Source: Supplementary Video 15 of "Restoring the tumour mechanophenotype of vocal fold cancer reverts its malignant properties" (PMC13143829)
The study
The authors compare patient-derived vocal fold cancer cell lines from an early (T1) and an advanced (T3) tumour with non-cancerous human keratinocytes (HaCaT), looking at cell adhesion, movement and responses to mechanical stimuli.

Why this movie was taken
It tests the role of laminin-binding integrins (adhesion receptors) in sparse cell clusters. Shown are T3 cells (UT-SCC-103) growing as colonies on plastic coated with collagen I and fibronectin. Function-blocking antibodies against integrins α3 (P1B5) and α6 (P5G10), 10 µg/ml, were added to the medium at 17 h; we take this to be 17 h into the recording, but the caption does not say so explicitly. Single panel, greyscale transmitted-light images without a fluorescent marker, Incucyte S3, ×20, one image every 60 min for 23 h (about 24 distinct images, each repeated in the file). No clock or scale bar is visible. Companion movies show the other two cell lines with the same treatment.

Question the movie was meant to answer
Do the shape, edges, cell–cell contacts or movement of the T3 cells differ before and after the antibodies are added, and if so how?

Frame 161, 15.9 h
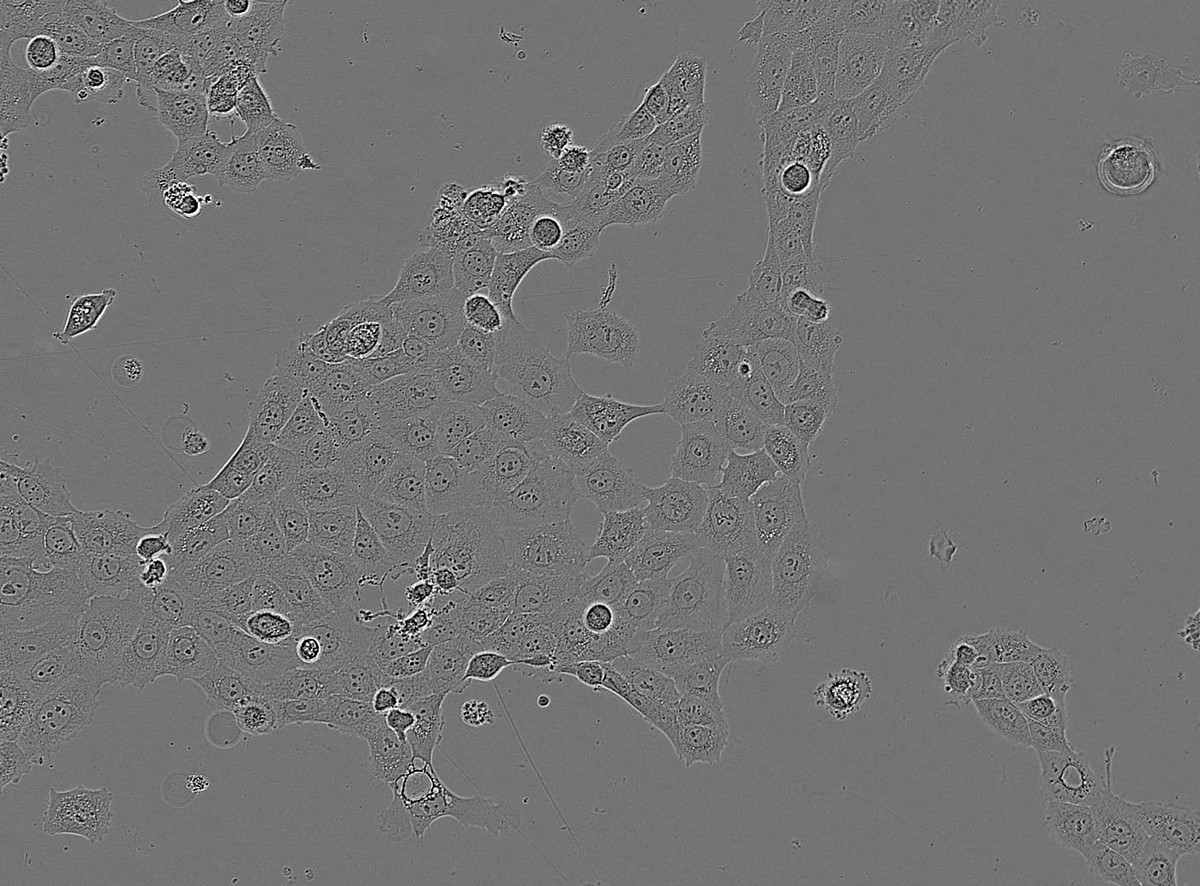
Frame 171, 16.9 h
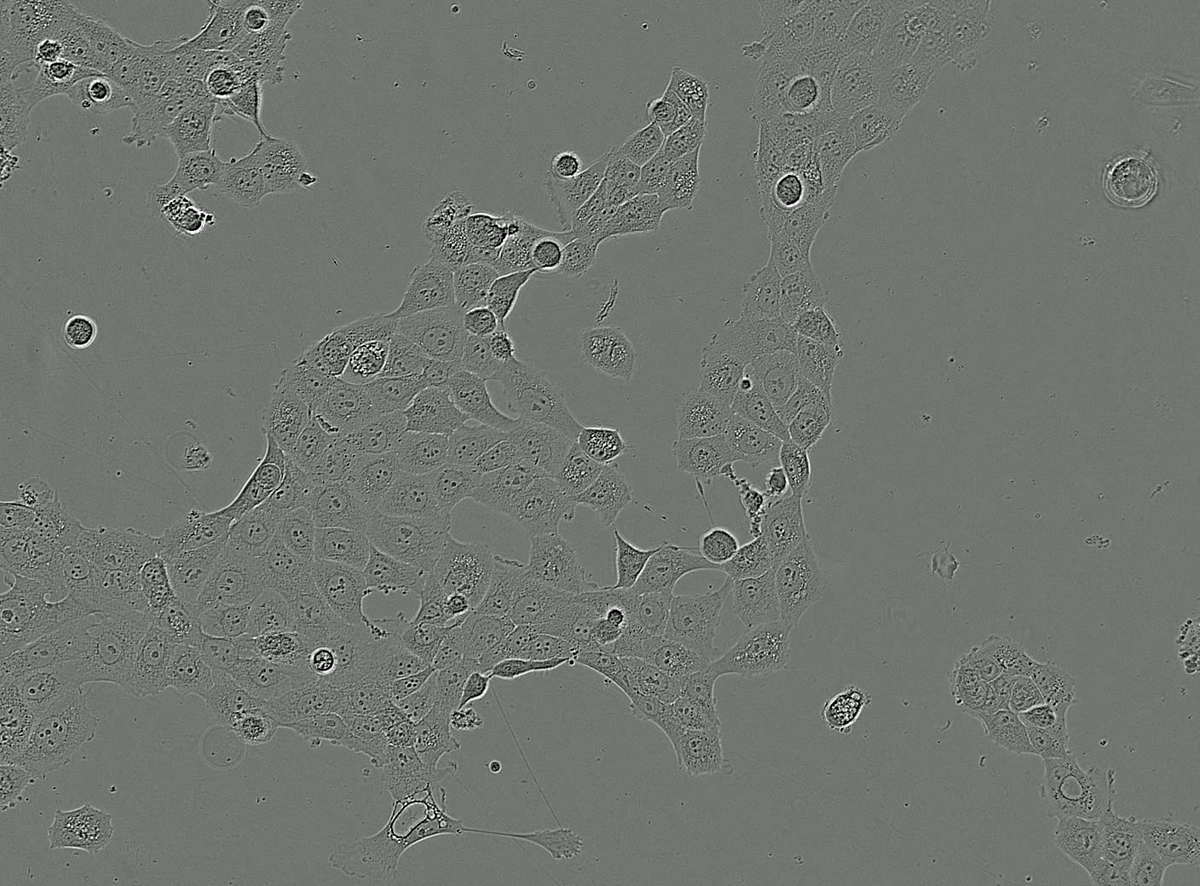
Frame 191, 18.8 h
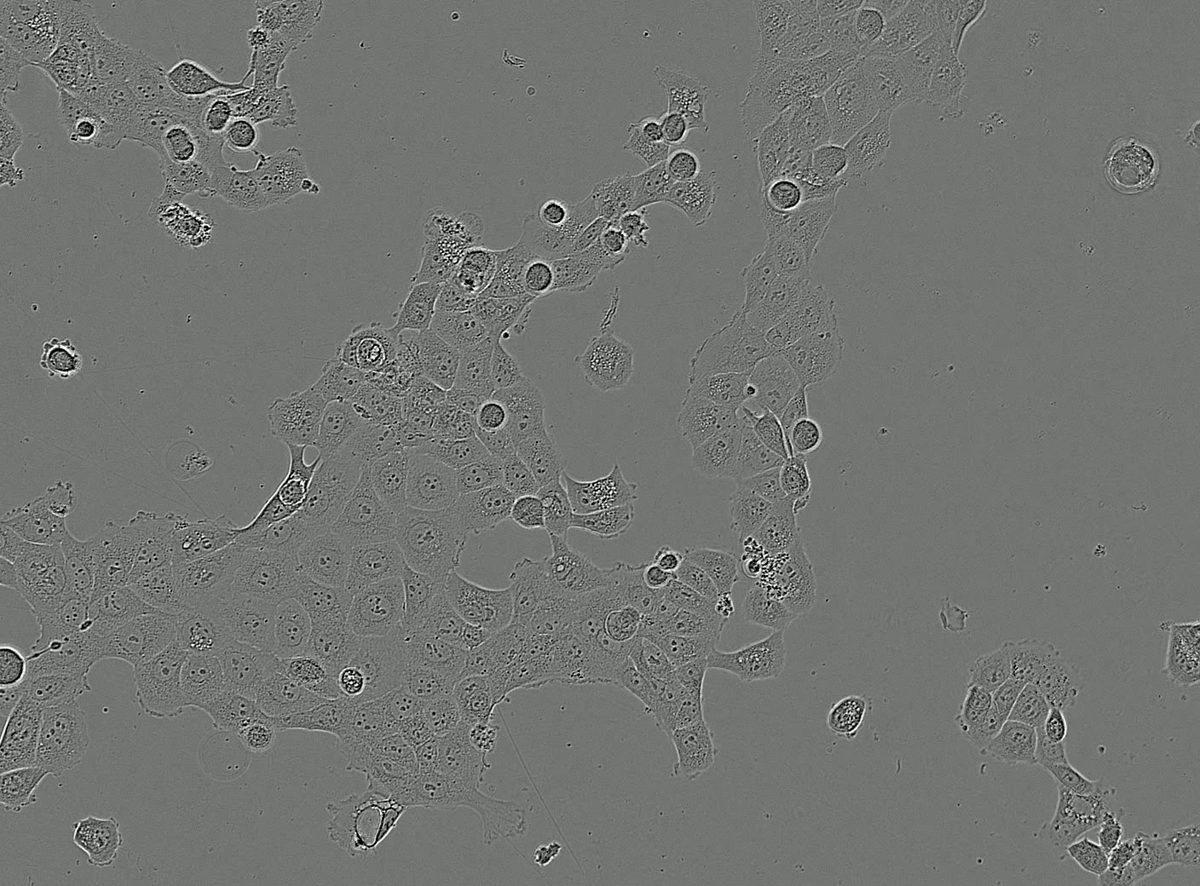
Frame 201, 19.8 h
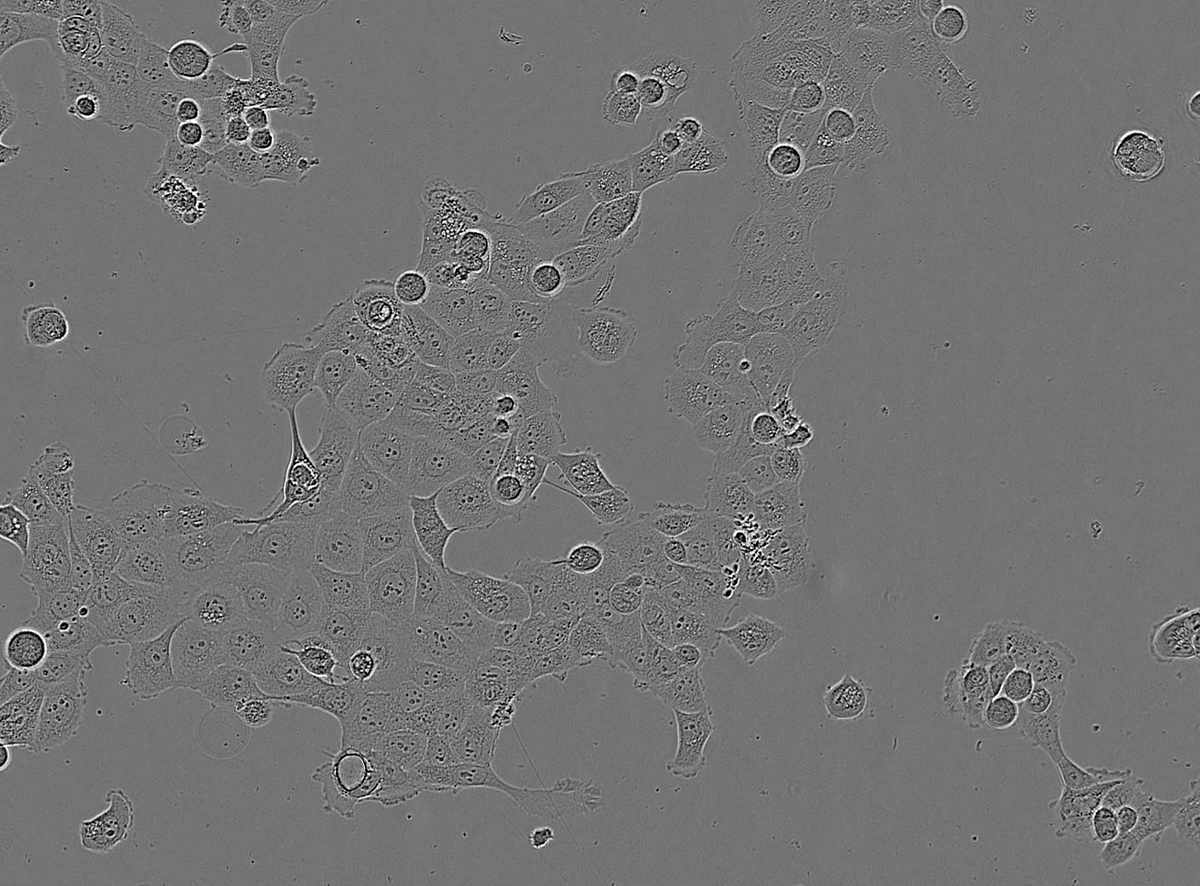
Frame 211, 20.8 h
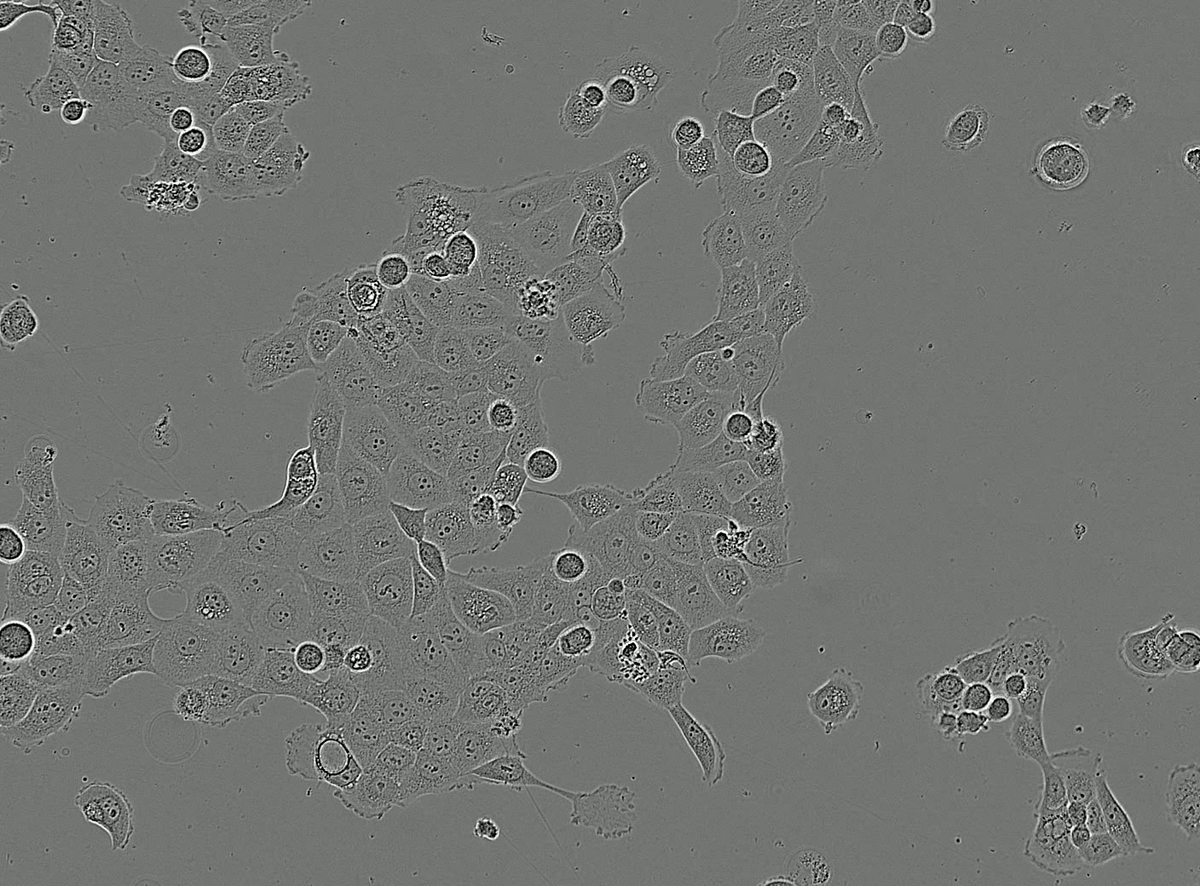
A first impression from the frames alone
Retraction at the probable antibody step is transient: covered area returns, but the thin, faint-bordered state does not. Seen: between 14.9 and 15.9 h the colonies retract together. Cover falls from about 57% to 49%, then 46%, and returns to about 54% by 21.8 h. At 21.8 h the sheet still looks different from 13.9 h: cells are cobblestone-like with sharp borders, rather than very thin with barely visible borders. Known: α3β1 and α6β4 mainly bind laminin, and collagen and fibronectin are also available here. Inference: the cells may compensate within 5-6 h by shifting to collagen- and fibronectin-binding integrins and settle in a more compact state, instead of simply losing adhesion. Area alone would miss this. Fresh medium, refocusing, antibody internalisation or incomplete blockade could also contribute.

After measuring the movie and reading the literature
Colonies retract then re-spread; control also retracts
When two laminin-receptor antibodies are added, T3 vocal fold cancer colonies pull in within one hourly image and regain most of the lost area within about six hours, but T3 colonies given an unrelated E-cadherin antibody also open gaps, and all six movies turn sharper at that step, so neither the dip-and-return nor the lasting look can be credited to integrin compensation.

The test that would decide this, an IgG or medium-only colony well, is not among the movies, and the nearest same-line control speaks partly against the first reader's explanation.

The observation itself holds. In the one T3 field given α3 and α6 integrin antibodies, colonies spread for 16 hourly images into a thin, faint sheet. At image 17 edges become smooth and concave and holes open. Cover falls from 59 % to 51 % and then 47 %, and rises to 55 % by image 23; the usual hourly wobble is under 2 points. All eight segmentation variants show dip and rise. The size of the return is less secure: it is half to two-thirds of the loss once the brighter contrast after the step is scaled down. Edges are ruffled again at the end, and rough nucleus counts in two boxes suggest closer packing than before.

The other movies limit what this means. Under the same antibodies the NC field falls and recovers clearly. The T1 field loses little: two isolated colonies shrink by about a tenth and do not recover. So a clear dip is seen in 2 of 3 lines. Under anti-E-cadherin, the T3 sheet also tears open over images 17-20, and with contrast scaled its cover dips and partly returns. NC and T1 show no clear dip there, but debris and contrast could hide one. What remains different in T3 is manner: with integrin antibodies the loss is immediate and cells stay joined; with anti-E-cadherin it is slower and cells separate.

The lasting sharp-bordered look is not integrin-specific. Texture jumps at the same step in six of six movies, with either antibody, and stays high. In the main movie rounded cells brighten as well, so optics, fresh medium or handling probably contribute, although the T3 E-cadherin halos changed little, so optics cannot be the whole answer.

A switch to collagen- and fibronectin-binding receptors is therefore possible but untested. Handling shock, antibody uptake, incomplete block, residual hold on cell-laid laminin and growth remain open. A keratinocyte assay found that α3 plus α6 antibodies abolish attachment to purified laminin-332 but leave about a quarter on cell-laid matrix.

The source paper reports the retraction and slowing; Fig. 3 and Extended Data Fig. 4 do not plot colony area, and recovery is not mentioned in the passages read. What is left is a small, uncontrolled addition: re-expansion in hours, and a warning that contrast across this step should not be read as cell shape.

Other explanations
A. Switch to collagen/fibronectin-binding integrins (first reader): about 25 %. For: ligands present; cover returns in NC and mostly in T3. Against: no receptor data; T1 on the same coating does not recover; T3 dips and partly returns under anti-E-cadherin too.
B. Antibody internalisation, loss or incomplete block: about 20 %. For: hours-long time course. Against/untested: no surface staining or re-dose.
C. Residual grip on cell-laid laminin: about 10-15 %. In PMC3341393 α3+α6 antibodies stop attachment to purified Lm332 but leave it at about 25 % on cell-laid matrix.
D. Passing shock from medium change, temperature or handling, then re-spreading: about 30 %. For: shared contrast jump in 6 of 6, debris change at the step, T3 E-cadherin gaps. Against: NC and T1 E-cadherin wells show no clear dip, although debris and contrast can hide one.
E. Optics alone: under 5 % for area, as holes and concave edges are plain; a real part of border sharpening.
F. Division and cells entering the field: contributes to the return; not separable at 60 min.
A-D are shares for the main cause of dip-and-return and can overlap; the rest is unknown.

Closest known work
Nearest: PMC13143829 (opened, source): the same retraction after α3/α6 block. Left as new: only the re-expansion within about six hours and the six-movie contrast jump, both without a proper control.
PMC3341393 (opened, passages): keratinocytes, P1B5 plus GoH3; blocks attachment to purified Lm332 fully, to about 25 % on deposited Lm332, without stopping Lm332 deposition on collagen. A 20-min attachment assay, not retraction of spread colonies.
PMC8784505 (opened, passages): α3β1 depletion slows collective MDCK migration, and JAM-A, found in complex with α3β1, regulates cryptic lamellipodia. No acute antibody time course.
Search abstracts only, not opened: PMC2873945 (integrin-blocking antibodies delay keratinocyte re-epithelialisation); PMC7064779 (lectin-driven β1 internalisation, reversed on washout).

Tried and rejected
Withdrawn after a further check: my first conclusion that E-cadherin wells show no retraction. Unscaled cover hid it in T3 because contrast and debris rise at the step; scaling and viewing the crop revealed it. Also withdrawn: a clear T1 dip; its loss is within noise in stricter settings (27.8→26.9, hourly SD 3.1), and only a modest shrinkage is seen in two colonies. The scale factors 0.8 and 0.67 are approximations of the contrast gain, so they bracket rather than correct.
Slowing could not be tested: stage jitter and failed matches, T3 about 16-31 px/h before and 11-30 after. Rounded cells are too few in T1 for a contrast reference, and in T3 E-cadherin halos rise little, which speaks against a purely optical jump. One debris-filter run returned nothing and was rerun as a check. Nuclei were counted only in two boxes of the main movie; no matched count for controls. Antibody monolayer movies were not opened: limit of five, and their captions give no before-state.

